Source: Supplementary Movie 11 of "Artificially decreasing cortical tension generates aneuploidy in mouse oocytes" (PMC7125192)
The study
The authors artificially lower the tension of the cortex in mouse oocytes to make them "extra-soft", and use live imaging to test what this does to the spindle and chromosomes during meiosis I.

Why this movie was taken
It goes with the analysis of how chromosomes are distributed through meiosis I. Left, a control oocyte; right, an oocyte expressing cVCA, a construct that forces branched (Arp2/3-dependent) actin nucleation at the cortex and is used to lower cortical tension. Chromosomes are labelled with Histone(H2B)-GFP, apparently the cyan signal, over what looks like a grey transmitted-light image. The magenta outline is the ellipse fitted around the chromosomes; the length of its long axis was measured over time. According to the methods, oocytes were imaged every 30 min from nuclear envelope breakdown to 7 h 30 min after it, on 10 planes 4 µm apart. No clock is printed, so the exact time of each of the 15 frames is unsure. Scale bar 10 µm.

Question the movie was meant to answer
How does the distribution of the chromosomes change over meiosis I, and is it the same in control and cVCA oocytes?

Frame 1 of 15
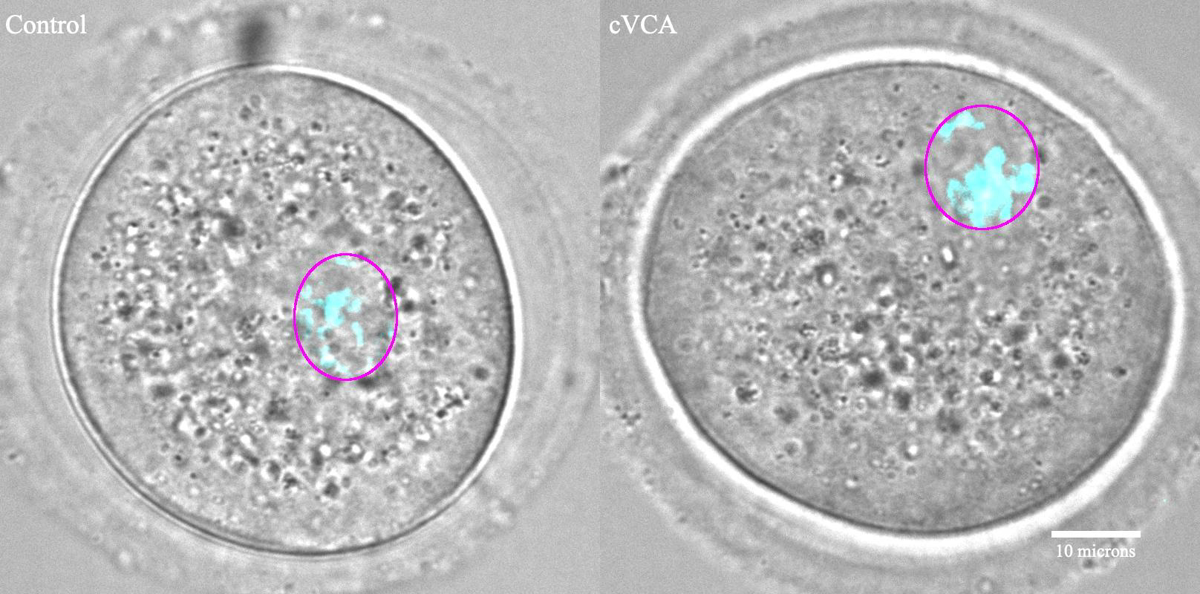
Each mouse oocyte, enclosed in its zona pellucida, is entering meiosis I, the division that separates homologous chromosomes and discards one set in a small polar body. After nuclear envelope breakdown, microtubules organise around the condensed bivalents without centrioles. Over several hours they form a bipolar spindle that gathers the chromosomes at its equator, and cytoplasmic actin with myosin then moves the spindle to the cortex. In normal oocytes, cortical tension falls during this period as a thick actin layer forms and myosin II leaves the cortex (PMC8077531). cVCA forces branched actin nucleation there and lowers tension too far. The experiment asks whether that mechanical change at the surface reaches the chromosomes deep inside.

Both oocytes look early, probably just after envelope breakdown: H2B-GFP marks condensed chromatin in irregular clumps rather than a plate, no nuclear outline is evident and no polar body has formed. The fitted ellipses have similar long axes, so chromosome spread starts out comparable. Position differs: the control chromosomes lie about 5 µm from the cell centre, whereas the cVCA group lies about 16 µm from it, close to the cortex, with one clump apart from the main mass. That probably reflects where the nucleus sat before breakdown, and a single cell cannot link it to cVCA.

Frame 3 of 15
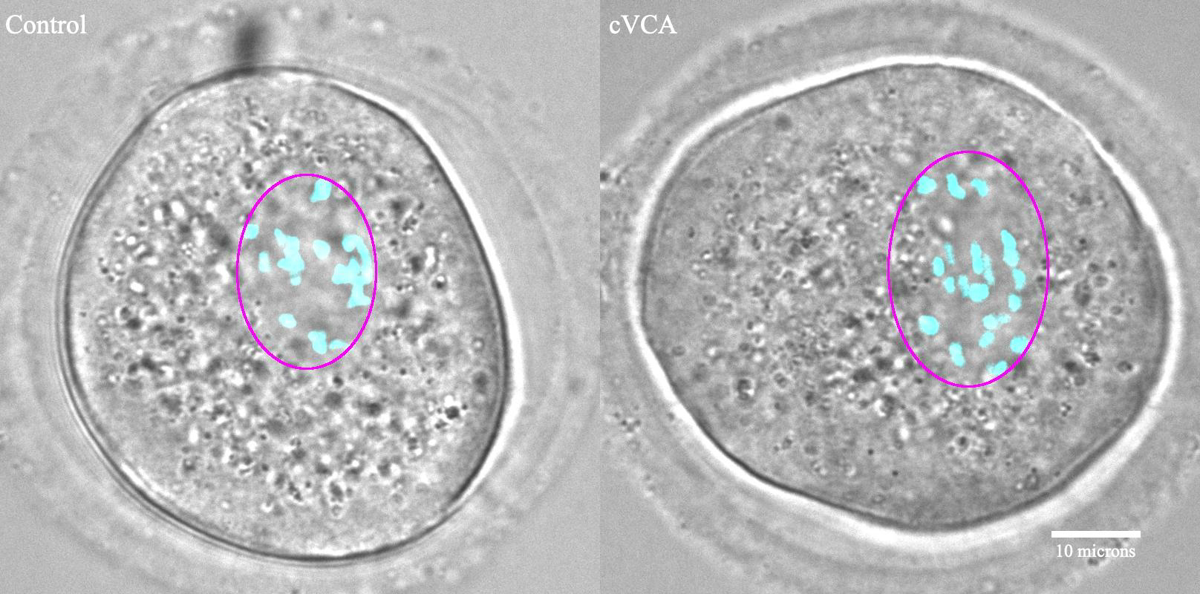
Both oocytes are loosening their chromosome mass into separate bivalents, as expected in early prometaphase, when microtubules grow among the chromosomes and push them apart before a stable bipolar axis forms. The H2B-GFP clumps resolve into discrete bodies, and a zone with few organelles opens around them, probably the space taken by the assembling spindle; microtubules are unlabelled, so this is inferred.

The timing differs. The cVCA group lengthens first, from about 14 to 22 µm in one step, while the control stays near 14 µm; the control then reaches about 22 µm and cVCA about 26 µm. Dispersal is therefore normal at this stage, and cVCA is so far earlier and wider, though a difference in stage between two cells could explain it.

Both groups also travel as they loosen. The cVCA chromosomes move inward by roughly 11 µm, halving their distance from the cell centre, so their initial cortical position was not fixed. The control chromosomes shift about 6 µm across the cell without becoming more central, so early movement of the whole group is not specific to cVCA. Both oocytes become less round, so this change in shape is not specific to it either.

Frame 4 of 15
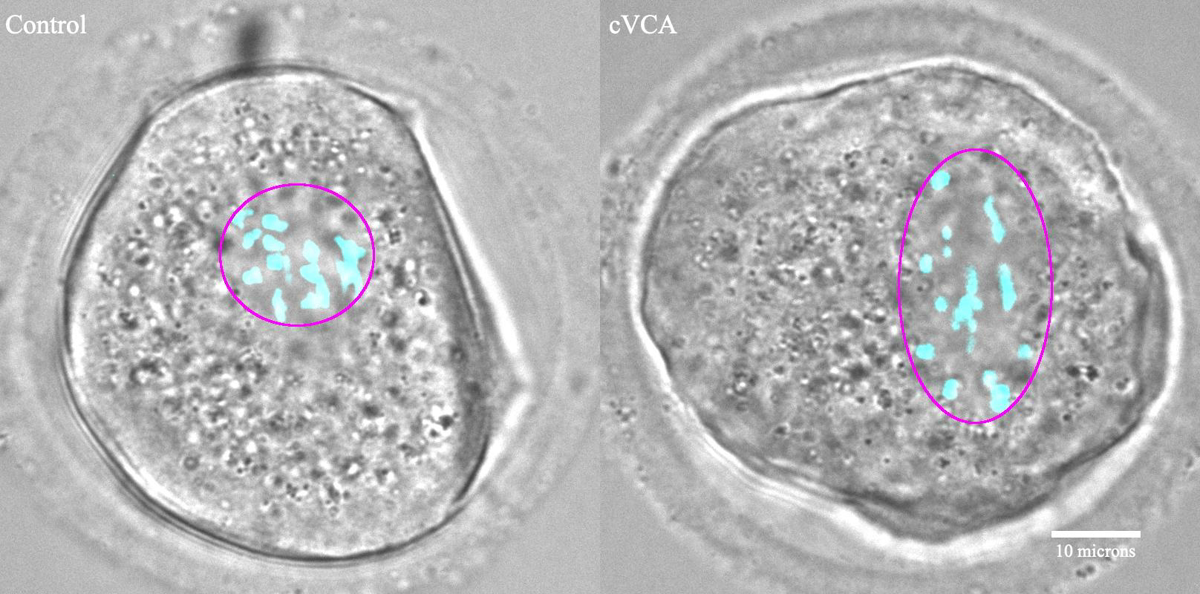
The two oocytes now diverge: the control gathers its chromosomes while the cVCA oocyte keeps spreading them. In the control, the outlying bivalents rejoin the group and its long axis falls from about 22 to 17 µm, with a nearly round outline. The shortening is one-directional: the group contracts along its former length while its width rises slightly. Microtubules and kinesins on the chromosome arms are probably drawing bivalents together as the spindle organises, though a group turning in depth could also look shorter. No metaphase plate has formed.

In cVCA, the group lengthens from about 26 to 31 µm with almost no change in width, leaving bivalents at both ends. Dispersal is therefore directional. What it follows is uncertain: in other control oocytes the microtubules form a ball for the first hours and become bipolar at about 3.6 h on average (PMC8077531), so a long bipolar spindle would be early here, and a stretched microtubule mass is only a guess. Continued spreading weakens the idea that cVCA is simply ahead in stage, since it should then gather first.

The cVCA surface becomes wrinkled in several places, consistent with a slack cortex. The control also flattens and angles along one side, so deformation alone does not explain the difference.

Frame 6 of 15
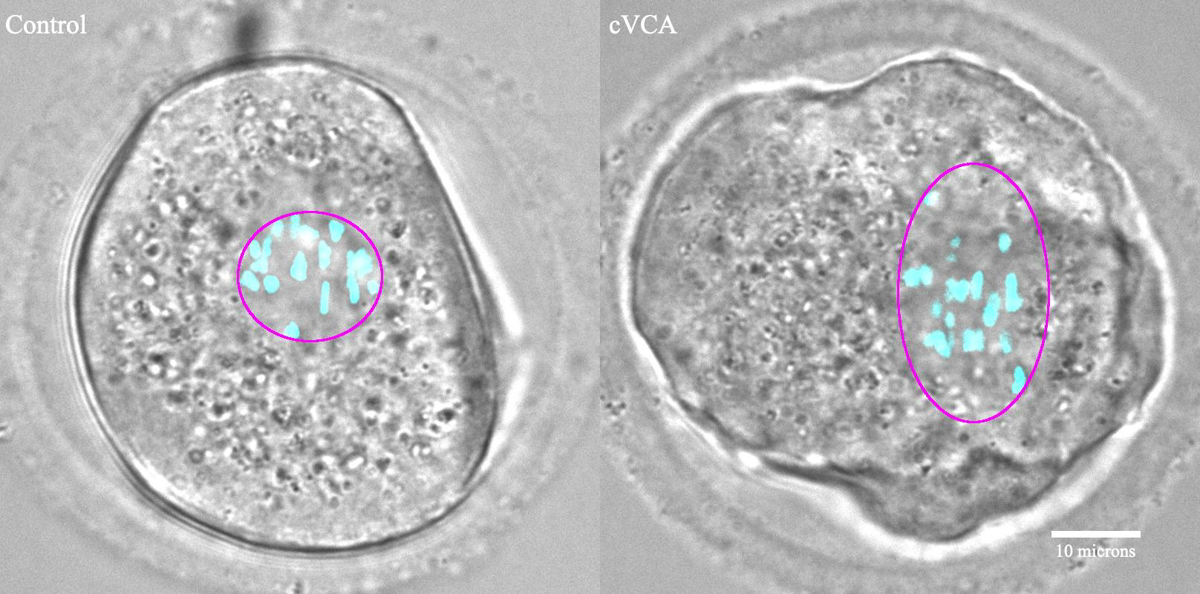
The cVCA oocyte now starts to gather its chromosomes, but incompletely. Most bivalents leave the ends and collect in a central band, while a few stay stranded toward both ends. These stragglers keep the long axis near 31 µm and then about 29 µm, so the ellipse understates how far the main group has gathered. Congression forces therefore still work under cVCA; the stragglers may simply lack stable attachments, and without labelled microtubules their place on the spindle is unknown.

The control oocyte tightens slightly, from about 17 to 16 µm, although one bivalent now lies apart from the rest. Several of the others lie as parallel rods, probably stretched between opposite poles as a bipolar axis takes hold, though not yet on a tight plate. Some cVCA bivalents share an orientation too, so alignment of individual chromosomes may be less affected than their spread.

The surfaces differ in degree: the control keeps one flattened side, whose corner softens only at the end of the interval, while cVCA indents on a new side and its folds deepen. This strengthens the case for a slack cortex, without showing that it causes the chromosome spread.

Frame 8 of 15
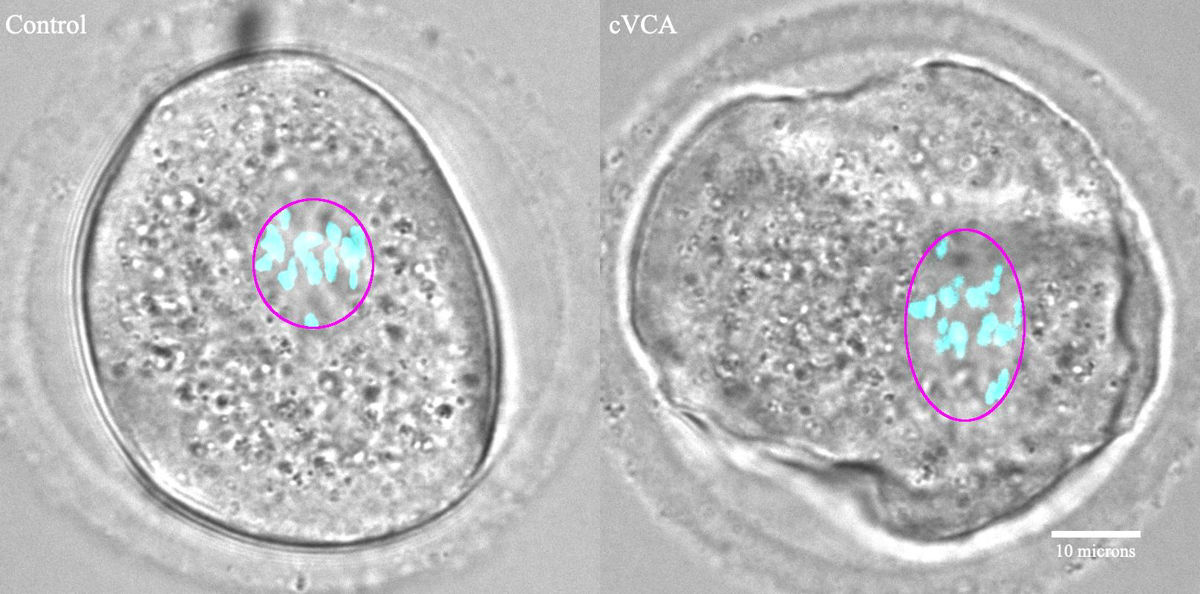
Chromosomes are congressing in both oocytes, but only the control is assembling something close to a single metaphase band. Its bivalents draw in sideways and form a belt of roughly parallel rods, probably as opposing kinetochore pulls and chromosome-arm kinesins centre them. Its long axis falls from about 16 to 14.5 µm early in the interval and then holds, kept up by one bivalent still outside the belt.

In the cVCA oocyte, gathering is late and uneven. The long axis drops slightly to about 27 µm, then sharply to 21 µm, chiefly because the straggler at one end moves about 5 µm inward. The chromosomes at the opposite end hardly move, and the central band, briefly denser, loosens into two tiers. This looks like unstable alignment rather than anaphase, since unaligned chromosomes remain at both ends; rotation in depth could contribute. Dispersal is therefore partly reversible. The control's flattened side rounds out during the interval, while the cVCA surface still buckles, so only the cVCA deformation persists.

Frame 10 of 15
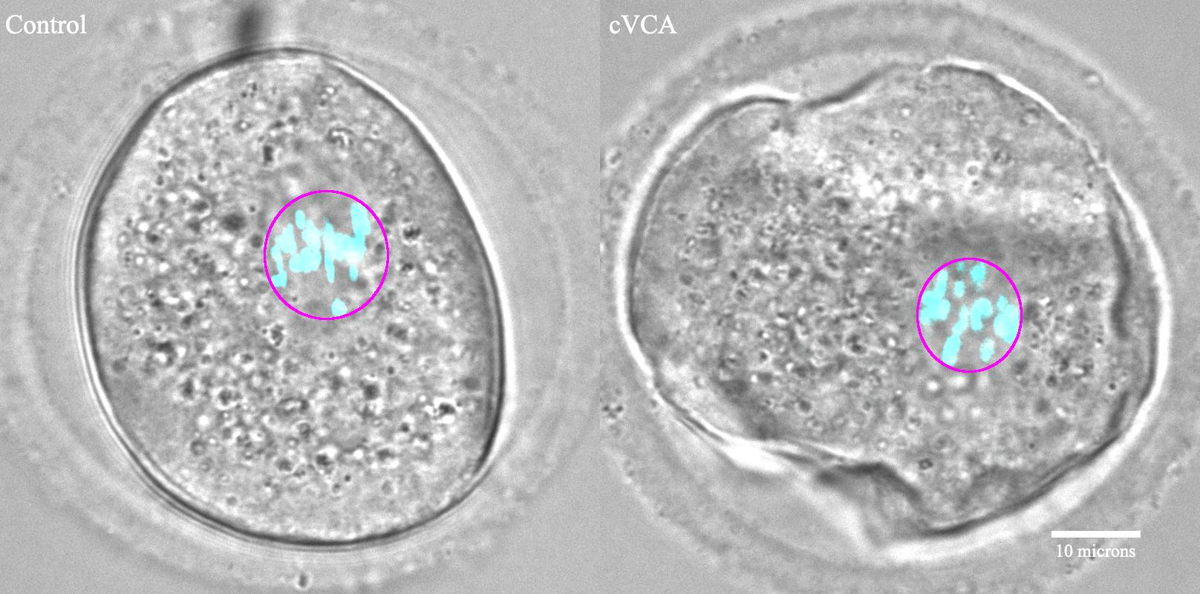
The cVCA oocyte finally gathers its stragglers, so its chromosome group becomes as compact as the control's, though without its order. The bivalents at one end rejoin first, taking the long axis from about 21 to 16 µm. The remaining chromosomes at the opposite end then move in, bringing it to roughly 13 µm. Congression under cVCA therefore seems delayed rather than abolished, probably because late kinetochore attachments and chromosome-arm forces eventually draw the outliers in.

The bivalents still form a scattered, roughly round cluster instead of a belt. They may be compact but unaligned, or the spindle may have turned in depth to show its plate partly end-on, which would also shorten the measured axis.

The control holds near 14 µm: its parallel rods keep the belt while at least one bivalent stays outside, so alignment is not complete there either. The cVCA surface remains deeply folded as its chromosomes gather, so a slack cortex does not by itself keep them dispersed.

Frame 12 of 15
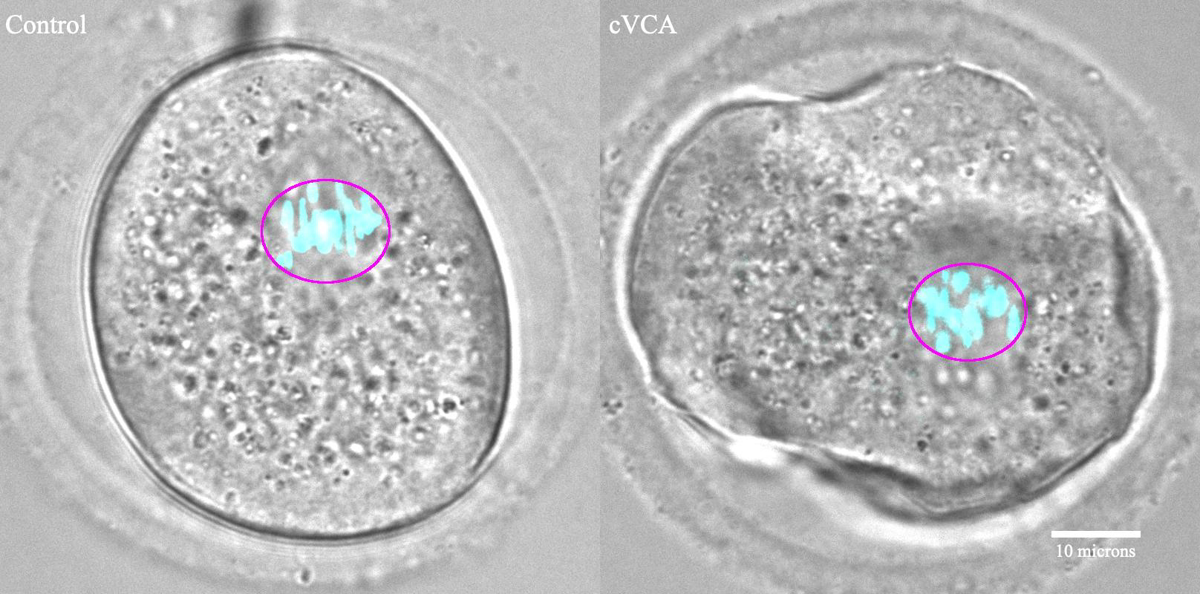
The control oocyte brings its last obvious outlier into the metaphase belt and begins shifting the whole chromosome group. The lone bivalent rejoins first, cutting the long axis from about 14.5 to 12.5-13 µm. The return to about 14.5 µm is not renewed dispersal: the ellipse now lies along the plate and is narrower across it. The parallel rods stay in register, and the group moves steadily, by roughly 2.5 µm, toward the narrower end of the oocyte along the axis of the rods. This fits early spindle migration, which in mouse oocytes depends on cytoplasmic actin and myosin, but the shift is small.

The cVCA chromosomes remain compact, near 13 µm, and flatten slightly, yet still form an irregular cluster with little net movement. Similar long axes therefore conceal poorer order, or a tilted plate. The cVCA surface smooths somewhat as its deepest indentation opens, so the folding is dynamic. Neither oocyte shows anaphase.

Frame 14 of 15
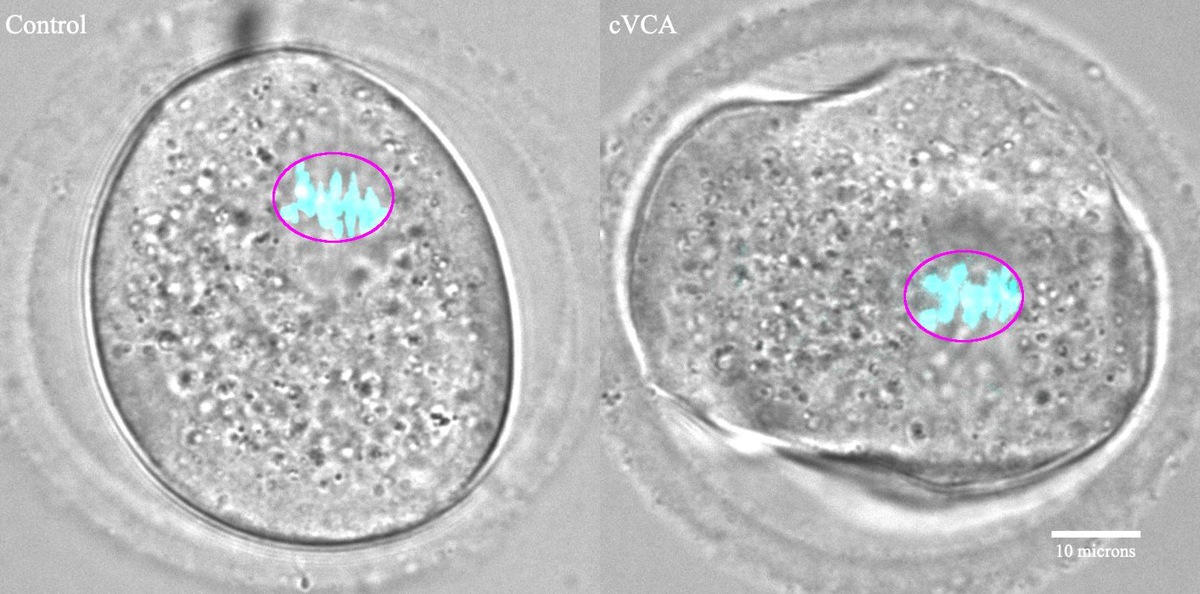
The control spindle is probably continuing its migration, while the cVCA oocyte arranges its chromosomes into a rough metaphase band. The control chromosomes move about 3 µm further toward the narrower end relative to the cell, advancing in each step with their rods still parallel. This persistence strengthens the case for directed transport by cytoplasmic actin and myosin. The long axis eases from about 14.5 to 13.7 µm, and the group remains well short of the cortex, with its centre about 13 µm from the nearest part.

In cVCA, rounded bivalents still lie on both sides of the main mass midway, then join a band containing some parallel rods. The long axis stays near 13.6 µm, so it misses this gain in order. Late biorientation is one explanation, but the band is seen at a single time point and rotation could have brought the plate edge-on. The group shifts only about 2 µm inward, while the nearby cortex flattens inward by a similar amount, so cell deformation may explain the movement. Neither oocyte shows anaphase.

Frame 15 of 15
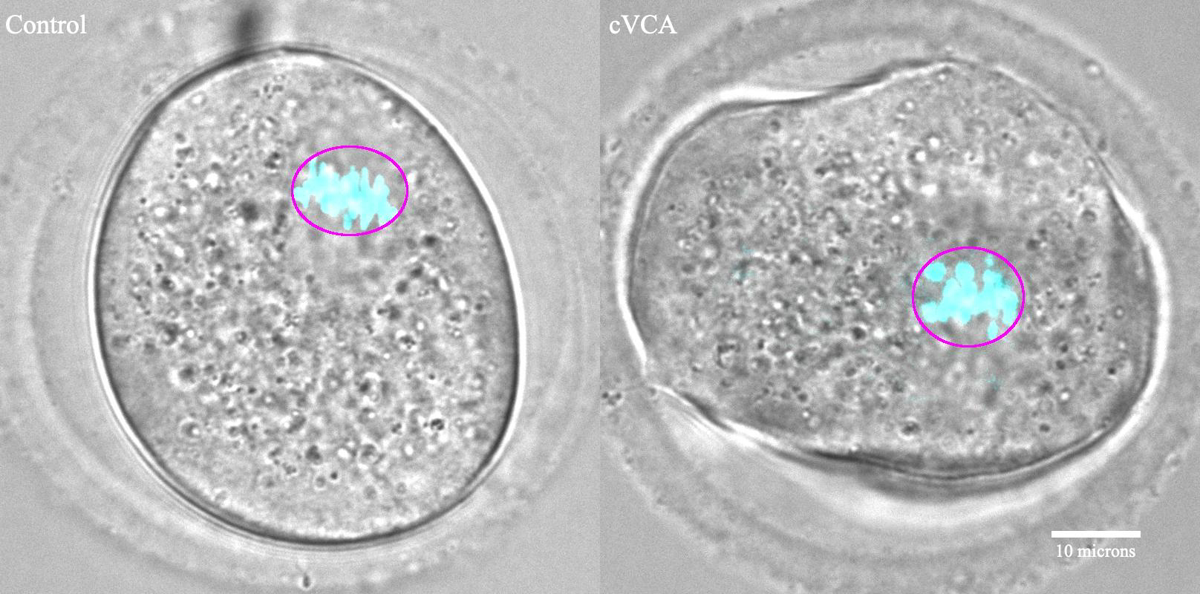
The cVCA oocyte fails to hold the rough band it had just formed, while the control keeps its metaphase plate. In cVCA, rounded bivalents again sit off the main mass on both sides, so the group shortens to about 12.5 µm but widens from roughly 10 to 11 µm. Attachments may still be unstable, or the spindle may be turning. The group barely moves.

The control's rods stay parallel in a slightly tilted plate about 13 µm long. It shifts nearly 2 µm, of which about 1.3 µm remains once the drift of the whole cell is removed. The movement is now partly sideways, and it brings the plate about 1 µm nearer the closest cortex, still some 12 µm away. This fits continued migration, although a single small step adds little.

By the end, the long axes match, but cVCA spread its chromosomes further (about 31 versus 22 µm), gathered them later and aligned them in a less orderly way. Neither oocyte shows anaphase or a polar body, so segregation errors cannot be judged, and one pair of cells cannot establish that low tension is the cause.

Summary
Mouse oocytes gather paired homologous chromosomes on a spindle built without centrioles; cytoplasmic actin and myosin then carry it to the cortex. Assuming 30 min per frame and counting from the first frame, both cells began with similar chromosome spreads (about 14 µm), then scattered their bivalents by about 1 h (frame 3), while both chromosome groups shifted within the cell. The control, peaking near 22 µm, was regathering by 1.5 h (frame 4), formed a belt by 3-3.5 h (frames 7-8) and brought its last obvious outlier into the plate by 5-5.5 h (frames 11-12). The plate also moved toward the narrow end, probably early spindle migration.

The cVCA oocyte stretched its chromosomes to about 31 µm by 1.5 h, kept stragglers at both ends through 3.5 h and became compact by about 4.5 h (frame 10). It formed only a rough band near 6.5 h (frame 14), which was less ordered by 7 h (frame 15). Its surface wrinkled deeply, consistent with a slack cortex; the control flattened along one side only temporarily. Neither oocyte showed anaphase or a polar body.

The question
The distribution differs between these two oocytes, mainly in the size and duration of dispersal. Both spread and then gathered their chromosomes, but cVCA spread them further (31 versus 22 µm) and took longer to gather them: its long axis fell below about 17-18 µm some 2.5 h after the control's, and to about 15 µm or less some 1.5 h after. Frames 4 and 8 show this best; by frames 12 and 15 the long axes are similar, although the control plate is more orderly.

The movie answers partly: clearly for this pair, not for the population. It cannot show that low tension, rather than another effect of excess branched actin, is responsible, or whether segregation errors follow. Rotation in depth could also alter the measured length.

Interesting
First, cVCA dispersal was directional: length rose to 31 µm while width stayed near 17 µm (frame 4). An overlong bipolar spindle is an unlikely cause so early, because control spindles become bipolar at about 3.6 h on average (PMC8077531), and in the study's Supplementary Movie 8 another cVCA oocyte had a round microtubule mass of about 20 µm in the first frames, with chromosomes spread no wider than about 22 µm. Such extreme early spread may therefore be particular to this cell. Its starting position near the cortex might contribute, which is a guess. Labelling microtubules and kinetochores in 3D in many cells would test it.

Second, compactness and order separated: cVCA matched the control's length, yet its rough band loosened again (frames 14-15). Attachments may remain unstable, but a turning spindle could look the same. The cVCA oocyte of Movie 8 also kept a looser chromosome group than its control just before anaphase, so late disorder looks more reproducible than wide early dispersal. My confidence is moderate at best; faster 3D tracking and cold-stable microtubule assays would distinguish the causes.

Third, the control group moved roughly 6 µm relative to its cell from frame 10 onward, ending about 12 µm from the nearest cortex, while the cVCA group showed little net late movement after its early inward shift. Excess cortical actin might disturb the cytoplasmic actin that moves the spindle, or cVCA may simply be delayed. My confidence is low; longer imaging with an actin probe, and softening the cortex without cVCA, would help.

